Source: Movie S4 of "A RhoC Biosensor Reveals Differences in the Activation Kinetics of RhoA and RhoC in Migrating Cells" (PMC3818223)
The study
The authors built a single-chain FRET biosensor for the small GTPase RhoC (RhoC FLARE.sc) and used it alongside an existing RhoA biosensor to compare where and when the two GTPases are active in mouse embryonic fibroblasts (MEF/3T3) during edge protrusion and retraction and during macropinocytosis.

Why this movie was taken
It is an additional example of RhoC activity at the edge of a MEF plated on fibronectin (5 µg/ml in the caption). The cell expresses the RhoC biosensor; no drug or other treatment is mentioned. The single panel is a pseudocoloured ratio image (FRET emission over CFP-type mCerulean emission), not raw fluorescence: a higher ratio means more active RhoC. The colour bar is not visible in the frames seen; from the paper, red and white appear to be the high end, with blue-green presumably low. Black is masked background. 40X, 2x2 binning; one frame every 10 s, 121 frames, 20 min. White scale bar 10 µm. The paper cautions that ratios in the outermost few pixels are unreliable because of masking and low signal.

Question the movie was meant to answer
Where in the cell is RhoC active, and how does this pattern change as the cell edge moves?

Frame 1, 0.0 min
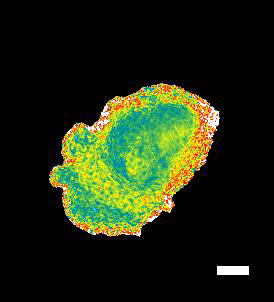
This is a mouse embryonic fibroblast spread on fibronectin, which its integrins grip while actin polymerisation pushes the edge out and actomyosin pulls it back. RhoC cycles between an inactive GDP-bound form and an active GTP-bound form; GEFs switch it on at membranes, GAPs switch it off, and GDI holds a reserve in the cytosol. From other work, active RhoC acts through formins and ROCK to promote actin assembly and myosin contraction, and can restrain cofilin. The biosensor's ratio reports the balance of active RhoC, so the movie can test whether activity accompanies protrusion, retraction or both.

At the start, RhoC activity is already polarised toward the periphery. The ratio is low over much of the cell centre, probably the thick region around the nucleus, and high around the margin. Along one long flank the active zone reaches several micrometres inward, too deep to be only a masking artefact. The opposite, lobed side has just a thin active rim, with a low-activity zone behind it in the broad lobe; that rim is less trustworthy. The ratio peaks at one blunt corner and in some indentations between lobes. These indentations may be contracting or left behind by advancing neighbours; one frame cannot show which.

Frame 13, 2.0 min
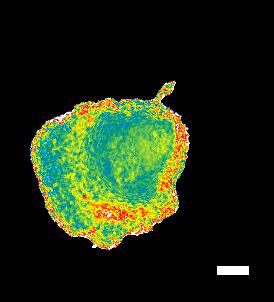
The fibroblast is migrating toward its lobed side, with RhoC most deeply active at the opposite, retreating flank. At the front, the lobes fuse into one smooth lamella that advances several micrometres, probably by Rac-driven branched actin. Behind its thin active rim, RhoC stays low. Indentations on this side fill in, so they were gaps between advancing lobes rather than contracting sites.

The rear flank withdraws by up to about 10 µm, yet its active band persists, narrowing as the edge moves in; the blunt corner's peak fades. RhoC–ROCK contractility could drive this retreat, though the timing cannot prove cause. Along the upper edge, a club-tipped strand remains near the former boundary, probably a retraction fibre held by adhesion. Its near-stationary tip argues against stage drift.

From about 1.3 min, an active band builds up along the lower side, then lies inside the edge as a notch there fills. It may mark a contractile arc or a folding ruffle.

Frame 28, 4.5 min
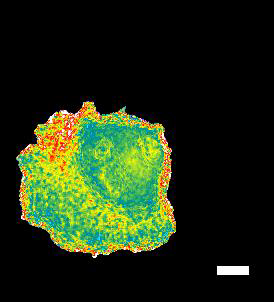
The fibroblast is redistributing RhoC activity as its leading edge turns. On the upper front shoulder, activity builds from soon after 2.0 min and fills a zone up to roughly 10 µm deep by 3.7 min, while the edge is still smooth and creeping outward. Only then, at 4.0–4.5 min, does that edge buckle and retreat locally by about 2 µm, leaving pointed projections probably held by adhesions. RhoC therefore rises before this retraction, consistent with ROCK-driven contraction, though a ruffle folding back remains possible.

The lower side does the reverse: its internal active band fades after 2.8 min and is much weaker by 4.5 min, while the lower and lower-front edges spread outward by several micrometres. That advance begins before the band has faded, so RhoC loss is not strictly required to start it.

The rear withdraws another 5 µm or so with its active band narrowing further. The retraction fibre thins and drops out of the mask by 3.7 min, so whether it detached is unclear.

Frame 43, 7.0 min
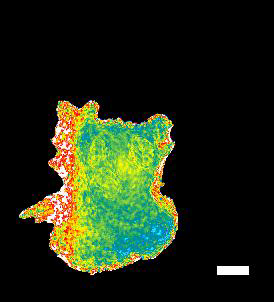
The fibroblast is losing its former front while it still spreads along the lower side. RhoC activity passes from the upper front shoulder down the whole old leading side, ending as a continuous band several micrometres deep. That side collapses inward by up to about 14 µm, and the sustained retreat favours ROCK-driven contraction over a folding ruffle at the shoulder. A tapered projection keeps its tip near the old boundary, probably anchored by fibronectin adhesions while the edge beside it withdraws.

The order varies along this side. The mid-front edge is already starting to withdraw at 4.5 min, when its ratio is only intermediate; activity and retreat then build together, and the ratio levels off near 6 min, after about 8 µm of retreat. RhoC may therefore sustain retraction as well as precede it. Below the projection, activity climbs first, from about 5.8 min; the edge there halts and begins to withdraw only at about 6.3 min, reaching roughly 3 µm by 7.0 min.

The lower edge meanwhile advances by about 5 µm, with activity behind its thin rim falling further, especially near the old rear. The rear flank's middle still pulls inward with a narrow active band.

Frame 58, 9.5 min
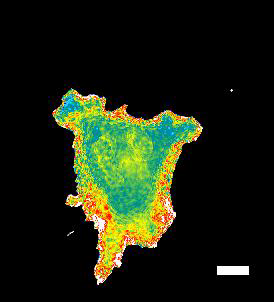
The fibroblast abandons its lower front and draws it into a tail, while the two upper corners become its protruding regions. The lower side's spread was therefore only transient.

Below the tapered projection, the edge keeps drawing in by about 3 µm to 8.0 min as RhoC activity climbs to a plateau. It then nearly stalls behind a pointed spike, and at 9.0–9.2 min gives way by about 5 µm within some 20 s, for up to 15 µm in all. RhoC was already high for a minute before this step, so adhesion loss probably set its timing, with ROCK-driven contraction supplying the pull. The projection thins and shortens to a stub, and a thin remnant near the tip of its lower neighbour is probably an adherent retraction fibre. At the lower rear corner the order differs: the edge already withdraws by 7.8 min over a low-activity interior, and deep activity appears mainly by 9.5 min. Neighbouring contraction or adhesion loss could start that retreat.

The upper front shoulder loses RhoC activity from about 7.8 min and spreads several micrometres as a low-activity lobe. The opposite corner advances about 9 µm similarly. Between that corner and the lower rear, however, the active band widens as the concave edge straightens outward, so high RhoC is not exclusive to retraction.

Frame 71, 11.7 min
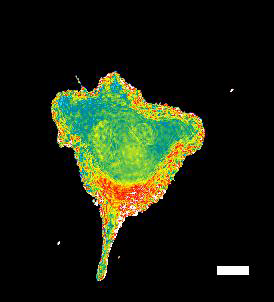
The fibroblast consolidates a single front–rear axis: RhoC activity concentrates across the tail base while the upper edge becomes one broad front. Between the tail and the old lower rear corner, activity climbs strongly by 9.8–10.2 min, before most of the roughly 10 µm retreat there. Withdrawal slows after about 10.7 min, yet a deep crescent of active RhoC remains beside the cell centre, so high activity alone does not set retraction speed. ROCK-driven contraction probably pulls the rear inward, and resistance from adhesions may now slow it.

The tail narrows while its tip stays nearly fixed, implying firm adhesion, and RhoC activity falls along its core. Pulling may therefore come mainly from its base. The old front projection's stub is absorbed.

Between the upper corners, the active, concave edge advances by up to about 12 µm as a lobe with low RhoC behind its rim. Toward the old rear, however, an active band persists as the edge advances about 5 µm, again separating high RhoC from retraction alone.

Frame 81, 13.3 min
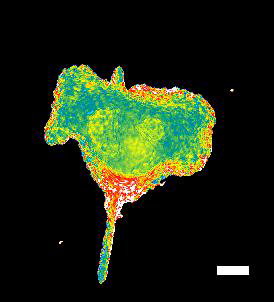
The fibroblast strengthens its tail–front axis, with protrusion now spreading around the old rear corner while RhoC activity concentrates where body meets tail. The deep crescent contracts into a smaller, very active wedge as both flanks of the tail base withdraw by roughly 4 µm. The tail shaft thins and stays low in activity, and its tip barely moves, supporting pull from the base against a firm adhesion.

At the old rear corner, the lower flank bulges outward by about 6 µm, mostly after 12.2 min. Its active band shifts outward with the edge, and low activity fills in behind, probably as Rac-driven lamella replaces a contractile border. The upper edge nearby advances about 6 µm yet keeps its active band, so RhoC still accompanies protrusion here.

The old front shoulder advances about 7 µm with low RhoC. From 12.8 min the neighbouring central lobe collapses to a narrow finger, without a clear, deep RhoC rise beforehand.

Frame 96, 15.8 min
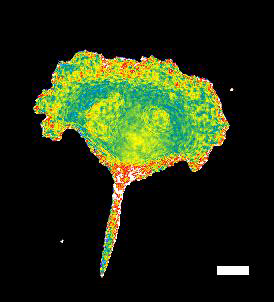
The fibroblast now moves like a classic polarised cell, with a broad fan-shaped front opposite its tail and RhoC active at both ends. Across the upper front, the edge advances by up to about 9 µm and fills the gaps around the narrow finger. The advancing lamella keeps its active rim, and by 15.8 min raised, patchy RhoC activity extends several micrometres behind it, unlike the quiet early lamella. RhoC could support formin-driven actin assembly or restrain cofilin here, though thin lamella also gives noisier ratios. Beside the old rear, a small active patch coincides with brief indentation around 13.7 min, then disperses as that edge spreads.

The tail base withdraws about 5 µm, still strongly active. As it narrows, part of this active base becomes the upper shaft: the outer limit of high RhoC stays fixed on the substrate while the body recedes past it, so activity has not travelled toward the tip. One flank of the thin shaft always reads higher, perhaps from channel misalignment, so its core is the safer guide. The outer shaft stays low even as the tip retracts about 3 µm, from roughly 15.2 min. This fits contraction at the base loading a distant adhesion that begins to yield. The nearby lower flank also withdraws, leaving a pointed projection, probably adhesion-held.

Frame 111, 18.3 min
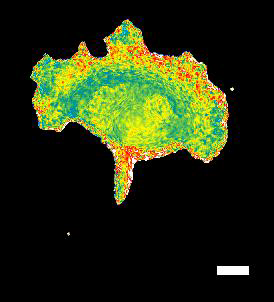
The fibroblast releases its tail while its front keeps extending. After creeping about 2 µm by 16.3 min, the tip pulls in roughly 20 µm over the next 2 min. The shaft shortens and widens by about half as its contents are drawn toward the body. RhoC was high in the base and upper shaft before this release, but not near the tip, supporting contraction from the base against a yielding adhesion. The tip moves at roughly 10 µm/min until 17.8 min and reaches about 15 µm/min by 18.3 min. Such progressive withdrawal suggests continued ROCK-driven contraction with sequential adhesion loss rather than one elastic snap. The base's peak activity eases as the tail shortens, and the tip stays lower.

At the front, a central lobe extends about 12 µm at a nearly steady 4–5 µm/min, with moderate to low RhoC toward its tip and a highly active band at its root. Its advance starts before the tail lets go, so release did not trigger it. The edge beside it already indents at 17.0 min, but strong RhoC appears there by 18.3 min, around a narrow finger whose flanks have withdrawn. Again, RhoC may sustain retraction rather than start it. The pointed projection beside the tail broadens into a lobe as its activity falls.

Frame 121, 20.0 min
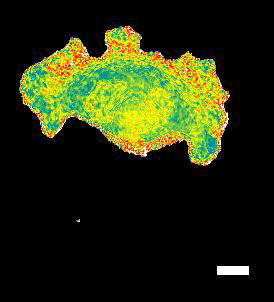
The fibroblast finishes absorbing its tail and ends as a crescent, with RhoC active along both the front and the rear. The tip pulls in another 15 µm: it speeds up to roughly 18 µm/min at first, then slows after 18.8 min as the shaft merges with the body. A last adhesion probably gave way around 18.5 min. Activity fills the shortening stub, then narrows to a rear band a few micrometres deep, consistent with ROCK-driven contraction winding down. The ratio also rises gradually over the cell centre, either from RhoC activation there or because the body changes thickness as the tail's contents return; a ratio image alone cannot tell.

Tail release brings no general forward surge. The central front lobe stops extending by about 18.8 min, narrows above its active root and then shortens about 3 µm, with activity rising at its tip late. One lateral end spreads about 4 µm with low RhoC, yet the adjoining edge fills in beside the former narrow finger while highly active.

Across the movie, deep RhoC activity best matches contracting regions, but also accompanies some protrusion, so local partners such as Rac probably decide which way the edge moves.

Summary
A fibroblast moves by pushing its edge with actin, gripping fibronectin through integrins and pulling with actomyosin. RhoC can feed this through formins and ROCK. At 0 min this cell had deep RhoC activity along its rear flank, and it advanced on the opposite side behind a thin active rim. Between about 2 and 7 min, activity filled the upper front shoulder, then spread down the old leading side, which collapsed inward. After a brief spread of the lower edge, the cell drew its lower front into a tail (7.8–9.5 min). By 11.7 min it had one front–rear axis, with RhoC concentrated at the tail base. A fan-shaped lamella followed by 15.8 min, with raised RhoC behind its rim. As the body receded, part of the active base narrowed into the upper tail shaft, while the outer shaft stayed low. The tip crept inward after about 15.2 min, withdrew mainly from 16.3 min and was absorbed by 20.0 min. Throughout, RhoC activity was rebuilt locally within minutes as polarity changed.

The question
The movie answers this partly. RhoC is active mainly at the periphery, in bands several micrometres deep. The deepest zones lie where the edge is retracting or about to retract: the front shoulder (before 4.5 min), the collapsing front side (7.0 min) and the tail base (11.7 min). Several protruding lobes have only a thin active rim, which is unreliable, over a low-activity interior. However, the upper edge advanced while strongly active (9.5–13.3 min), and the lamella at 15.8 min had raised activity behind its rim. Activity preceded retraction at the shoulder and below the projection, built up with it at the mid-front, and followed it at the lower rear corner. One cell without RhoC perturbation cannot show cause.

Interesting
First, RhoC activation progressed around the cell edge: shoulder (half-risen by 3.7 min), mid-front (about 5), below the projection (about 6), lower front (7–9) and lower rear (9–9.5). That is roughly 80 µm of edge at about 13 µm/min, and the turn to retraction travelled with it in most places. It may be a wave that turns front into rear; in breast cancer cells, RhoA and Rac1 activity waves link front and rear (PMC7380942). Confidence is moderate. Perimeter kymographs in many cells, with a myosin II marker, and local optogenetic RhoC activation could test it.

Second, the tail tip yielded while RhoC was high only in the base and upper shaft. Contraction may therefore load the last adhesion from a distance, without RhoC being activated at the adhesion itself. The pattern is clear, but cause is uncertain. Imaging paxillin with the biosensor, plus RhoC depletion or ROCK inhibition, would test whether release is delayed; RhoA might compensate.

Third, the lamella was quiet early but patchily active from about 15 min, perhaps because protrusion shifted from Rac-driven branching toward formin use. Confidence is low, because thin lamella gives noisy ratios. A GTPase-dead biosensor control, Rac imaging and formin inhibition could separate these possibilities.

